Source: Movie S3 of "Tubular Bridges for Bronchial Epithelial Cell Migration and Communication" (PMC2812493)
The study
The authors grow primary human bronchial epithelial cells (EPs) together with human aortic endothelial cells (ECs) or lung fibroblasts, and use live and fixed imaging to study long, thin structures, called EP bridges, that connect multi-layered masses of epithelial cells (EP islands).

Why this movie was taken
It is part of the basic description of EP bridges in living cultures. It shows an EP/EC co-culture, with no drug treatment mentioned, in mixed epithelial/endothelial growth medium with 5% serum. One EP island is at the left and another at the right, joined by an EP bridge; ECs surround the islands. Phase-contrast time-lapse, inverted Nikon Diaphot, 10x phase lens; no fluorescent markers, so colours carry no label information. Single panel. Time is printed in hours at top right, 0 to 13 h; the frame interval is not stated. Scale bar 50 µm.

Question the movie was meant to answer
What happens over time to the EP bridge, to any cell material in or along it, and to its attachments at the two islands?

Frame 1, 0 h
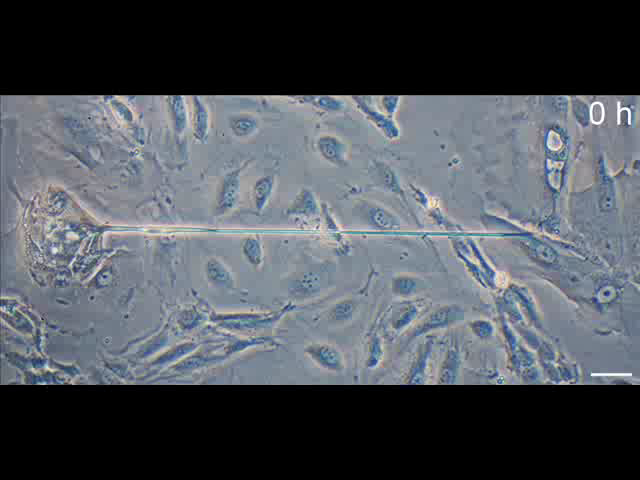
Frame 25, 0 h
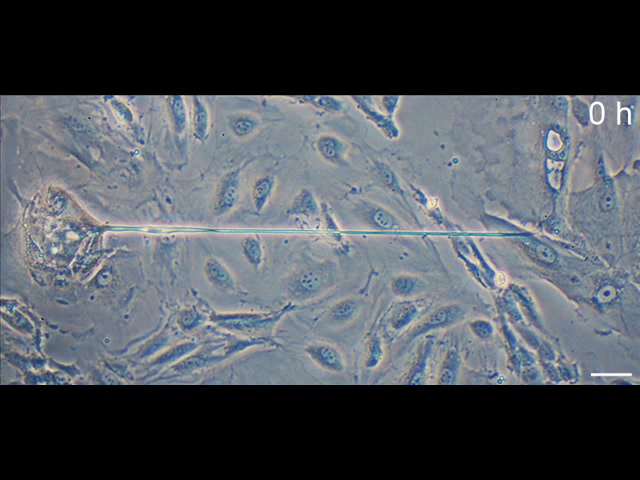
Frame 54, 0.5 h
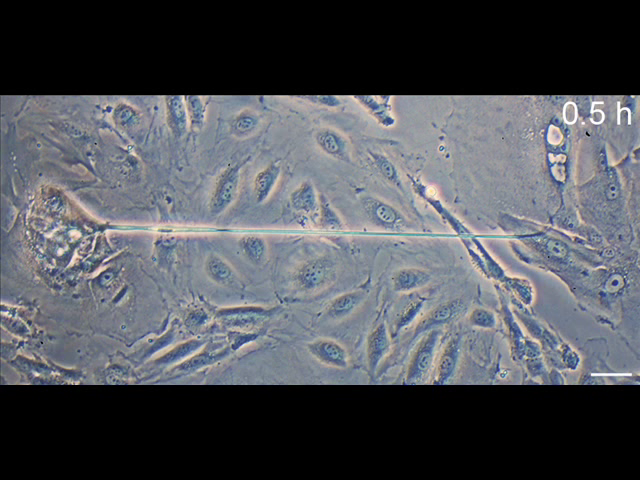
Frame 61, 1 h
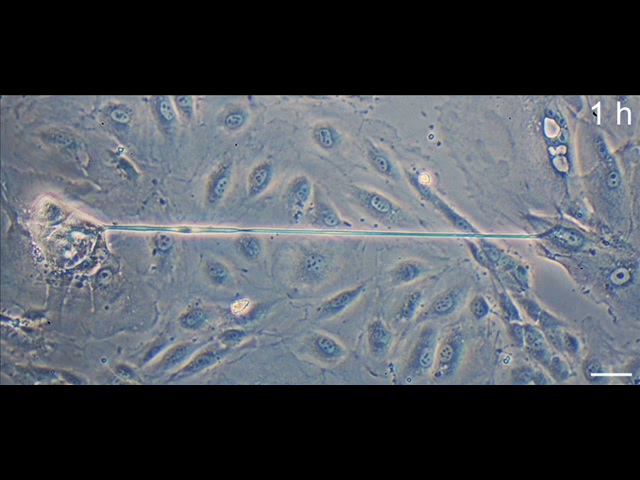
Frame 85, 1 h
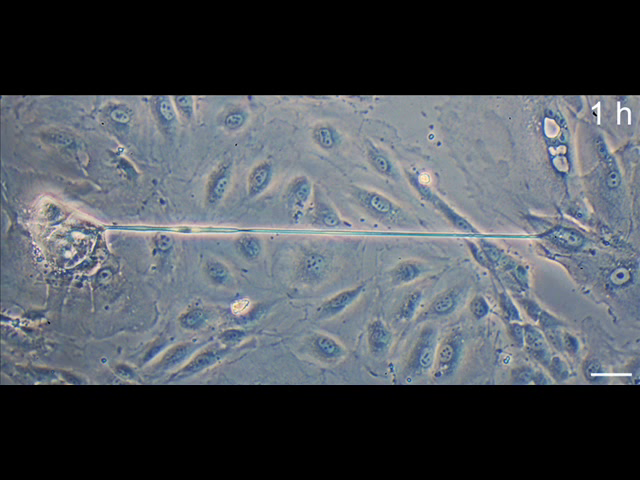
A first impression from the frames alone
A spindle of cell material crosses the whole bridge one way, in a stop-and-go pattern. Seen: a swelling next to the left root at 0 h reaches the far cells by 12-12.5 h and never reverses between recorded images. It advances up to 2.5 h, nearly stalls and lengthens between 3.5 and 5 h, advances modestly to 6.5 h, then runs faster from 6.5 to 12 h while the root-to-tip distance is nearly constant. Inference: the early part may be carriage by a lengthening bridge, but the late part needs motion along it, most simply a stretched epithelial cell moving between islands. The stall overlaps with the sideways shift of the far anchorage and the tall, contracted left island, so changes in tension may gate movement. A moving slug of cytoplasm is not excluded.

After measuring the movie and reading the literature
Cell crosses a living bridge with one pause
In one movie, a spindle-shaped body, probably a lung-airway cell, travelled about 0.4 mm in one direction along a thin living bridge over half a day, with one slow spell of about two and a half hours; the source paper already reports the journey, and the cause of the slow spell is unknown.

What cannot be tested comes first. The movie has no label and only 14 pictures, each held for about 30 frames, with times rounded to half an hour. It cannot show a nucleus, a motor or a cause, and everything below is one cargo on one bridge.

The first reader is right about the main event: a swelling beside the left island moves only rightwards and by 12-12.5 h lies past the bend near the flat cells. I straightened the bridge in each picture and followed a bright blob with a dark core, a dark neck ahead of it and a granular body behind it. Blob and neck advance at about 30-44 um/h until 2.5 h. Then all three landmarks slow to 6-7 um/h until 5 h, with or without correction for field drift. The body then moves at about 24 um/h and, from 6.5 to 10 h, about 40 um/h. This is one slow spell. It starts by 2.5 h, and drift correction suggests it may begin slightly earlier. Finer stop-and-go is beyond the data. The swelling at 0 h and the late spindle are different parts of one cargo.

A migrating elongated epithelial cell remains the simplest account, but no nucleus can be identified even in the sharper Figure S9, so a slug of cytoplasm is possible. Early motion is not uniform stretching of the bridge, which fails for both landmarks tested. Rigid carriage fails for the blob but not for the neck, within reading error. The slow spell overlaps with a bend at the far anchorage, one event of one. The far segment is wrinkled later while the cargo moves, so a tension rule has little support. The two humps do not steadily close during the pause, which argues against a catch-up. Entry into the far island is not seen, and at 13 h the strand behind is broken.

One of five other movies opened, Movie S2, shows similar one-way passage; its pauses were not measured. Beads move on a cell-free strand in Movie S5, so marks on the bridge cannot serve as a fixed ruler.

The source paper already reports this crossing. Figure S9 is cut from this movie and labels a cell migrating left to right over 10 h. I found no speed or pause in its text. Intermittent movement on fibres is known in neurons. What remains new is one measured slow spell in one crossing, a small detail of a reported result.

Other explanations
1. Cytoplasmic slug or large vesicle, no whole cell (0.17). For: no visible nucleus; front blob looks vacuole-like; beads and a bleb move on bridges in Movie S5 and Fig 3A; a bead behind the spindle moves 308 to 331 px at 12-12.5 h. Against: size and granular texture.
2. Early carriage by a lengthening bridge (0.08). Uniform stretch excluded for 2 of 2 landmarks, rigid carriage for 1 of 2; uneven feed untested.
3. The strand behind is the cell's own tail, dragged with it, not a fixed tube (0.3; compatible with the best explanation). For: specks near the rear at 213, 276, 300 px (6.5, 8, 9 h); the strand is faint at 12.5 h and broken at 13 h. Against: speck identity over 1-1.5 h gaps is unsure and some may be substrate debris.
4. Two cargoes that merge, the pause being a catch-up (0.08). For: two width humps at 2-5 h. Against: spacing is 51, 42, 36, 41, 36 px at 2, 2.5, 3.5, 5, 6.5 h, so there is no steady closing during the pause.
5. Slow period is an artefact of view shift or clock rounding (0.05). Against: raw and drift-corrected ranges agree for 2.5-5 h. For: onset time does change with drift correction. Finer speed changes are not trustworthy.

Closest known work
Nearest: PMC2812493, the source paper (opened in passages). Same movie, same one-way crossing, same reading as a migrating cell. It gives no trajectory or pause that I found; that measured slow spell is all that is left as new.
PMC2440755 (opened in passages): neurons on fibres move in saltatory steps imaged every 2 min, faster cells above 26 um/h. Same: intermittent one-dimensional movement at similar speed. Different: neurons, much shorter time scale, not a cell-built bridge.
PMC7226329 (review, opened in passages): tumour microtubes as rails for nuclei. Different: glioma, nuclei.
Seen only as search openings: PMC6627020 (speed peaks in confined cells), PMC6334941 (theory of bodies in membrane tubes).
Seven searches returned no later measurement of cell speed along epithelial bridges; the index is limited.

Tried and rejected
Whole-field patch registration: 63-87 matches up to 2 h, then few and scattered (16 or fewer from 6.5 to 10 h, 5 at 10-12 h), so late speeds are not drift-corrected. Automatic spindle detection failed where cells or debris cross the bridge and picked the rear body rather than the blob at 3.5 h. Bridge marks as a fixed ruler: rejected. Uniform stretch: rejected; rigid carriage: rejected for the blob only. My earlier statement that the two humps merge in the pause is narrowed: the rear body widens while spacing stays near 36-41 px. Pauses in Movie S2 were not measured.

